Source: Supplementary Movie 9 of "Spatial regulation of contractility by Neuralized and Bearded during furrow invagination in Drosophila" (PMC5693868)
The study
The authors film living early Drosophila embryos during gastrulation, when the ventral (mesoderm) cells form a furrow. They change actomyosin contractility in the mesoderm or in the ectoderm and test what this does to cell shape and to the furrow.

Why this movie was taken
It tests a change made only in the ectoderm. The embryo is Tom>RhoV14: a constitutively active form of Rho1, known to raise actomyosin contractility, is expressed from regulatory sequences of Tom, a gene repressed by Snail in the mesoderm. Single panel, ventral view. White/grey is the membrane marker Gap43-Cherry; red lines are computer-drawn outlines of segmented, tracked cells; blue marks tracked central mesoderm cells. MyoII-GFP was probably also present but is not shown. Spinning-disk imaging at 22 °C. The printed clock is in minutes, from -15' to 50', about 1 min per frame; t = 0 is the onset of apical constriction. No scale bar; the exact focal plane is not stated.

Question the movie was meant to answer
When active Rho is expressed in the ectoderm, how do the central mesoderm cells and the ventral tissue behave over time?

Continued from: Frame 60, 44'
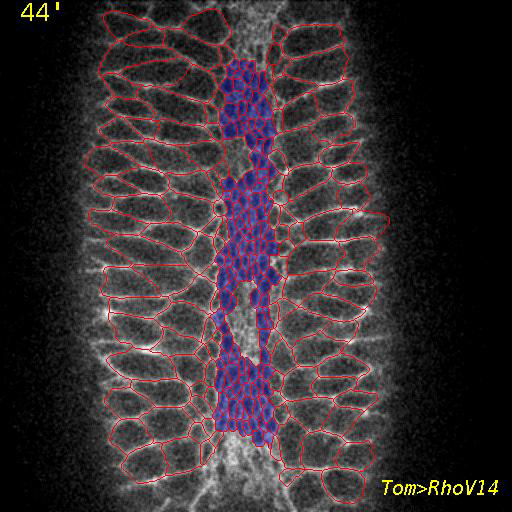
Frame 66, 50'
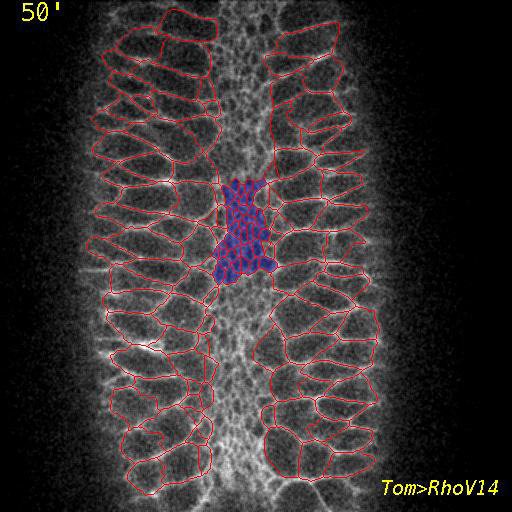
The mesoderm now lies at the surface along nearly the whole visible midline and stays there, so eversion is essentially complete. Small apices become resolvable beyond the marked cells toward both ends, and most of the two hazy holes fill with outlines by 46'–47', as expected if the last low floor rose. The abrupt loss of marked cells after 45' is therefore a tracking failure, not renewed internalisation.

The exposed mesoderm now deforms with the sheet around it: where it is still tracked, it narrows by about 8% in six minutes as it lengthens by a similar amount along the embryo. Its apices remain much smaller than the flank cells, with no general relaxation. Residual contractility probably keeps them small. Myosin is not shown here, but a sister Tom>RhoV14 embryo filmed with MyoII-GFP keeps strong myosin across the apices of its resurfaced ventral cells at 44'–50', so simple passive packing is less likely.

Flank extension slows, to roughly 8% over these six minutes. Here the mesoderm constricted and began to fold but could not stay inside. Excess tension in Rho-activated ectoderm best explains this, and the sister embryo's strong junctional myosin in the ectoderm fits, though neither movie measures tension.

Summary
In the ventral epithelium, mesodermal actomyosin normally shrinks apices, pulls lateral cells inward and bends the sheet; folding therefore depends on both the mesoderm's pull and how far its neighbours yield. Here the central mesoderm stayed undeformed from -15' to -6', began uneven constriction around 0', and narrowed strongly across the midline until about 15', slowing by 18'. Its cells became small and slender along the embryo, mostly keeping their neighbours, while the tissue also shortened lengthwise by about 20% between 5' and 15' and outer flank cells stretched toward the midline from 12'. A groove formed by 21' and deepened to about 25' as tissue rolled over its lips, but the mouth never closed. From about 20' the flanks lengthened along the embryo, fastest from 29' to 34', probably germband extension. Internalisation stalled by 29'–32', and the floor began to rise in the middle from about 31', unmistakably by 37'. Small mesoderm apices resurfaced at 38'–40' and lined nearly the whole visible midline by 50'. Excess ectodermal tension probably tipped the balance outward, although neither tension nor myosin was visible here.

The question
With active Rho in the ectoderm, the central mesoderm still constricts and starts to invaginate, but the fold stays open and then everts. The movie answers the behavioural question clearly: the frames at 5' and 15' show constriction, 21'–32' an open groove, and 38'–50' small apices returning to the surface. Tracking was lost in the furrow, so individual cells cannot be followed through it, but the resurfacing apices make a focus change alone unlikely. A wild-type embryo in the same study narrows somewhat faster (over half its strip width by 7', against just over a third here), starts to furrow by about 7' and is closed to a slit by 10'–13', so entry here is late as well as unstable, with one embryo of each compared. The cause is answered only partly. A sister Tom>RhoV14 embryo filmed with MyoII-GFP shows junctional myosin building up in the ectoderm by 34' and strong apical myosin still in the mesoderm as it resurfaces. That favours ectodermal pulling over a loss of the mesoderm's motor, but tension was not measured.

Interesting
First, the mesoderm apices return still small and remain so at 50', and in the sister embryo they still carry myosin. Apical constriction may therefore not be enough to hold a fold. In optogenetic work, the mesoderm is bistable: past a transitional shape it folds even without myosin, and modelling attributes this to compression from the surrounding ectoderm (PMC8896829). An ectoderm that pulls instead of compressing might remove that stable folded state. I am confident of the small size, less of this explanation. Laser cuts in the ectoderm beside the groove at about 30' would test whether release lets it close.

Second, the floor begins to rise (about 31') when flank extension is fastest (29'–34'). Lengthwise stretching could help flatten the fold, or merely coincide. Wild-type flanks also extend, at nearly 2% per minute from about 15', while their furrow stays shut, so extension alone is not enough. I have low confidence in a causal link. Blocking extension, for example in eve mutants, while keeping Tom>RhoV14 would test it.

Third, the middle of the groove darkened later than the ends (21'–25') and came back first (31'–39'). The fold may be shallowest and least stable there, perhaps because tension or curvature varies along the embryo. I am moderately sure of the order, but slight tilt could contribute. Light-sheet depth measurements in several embryos would check it.

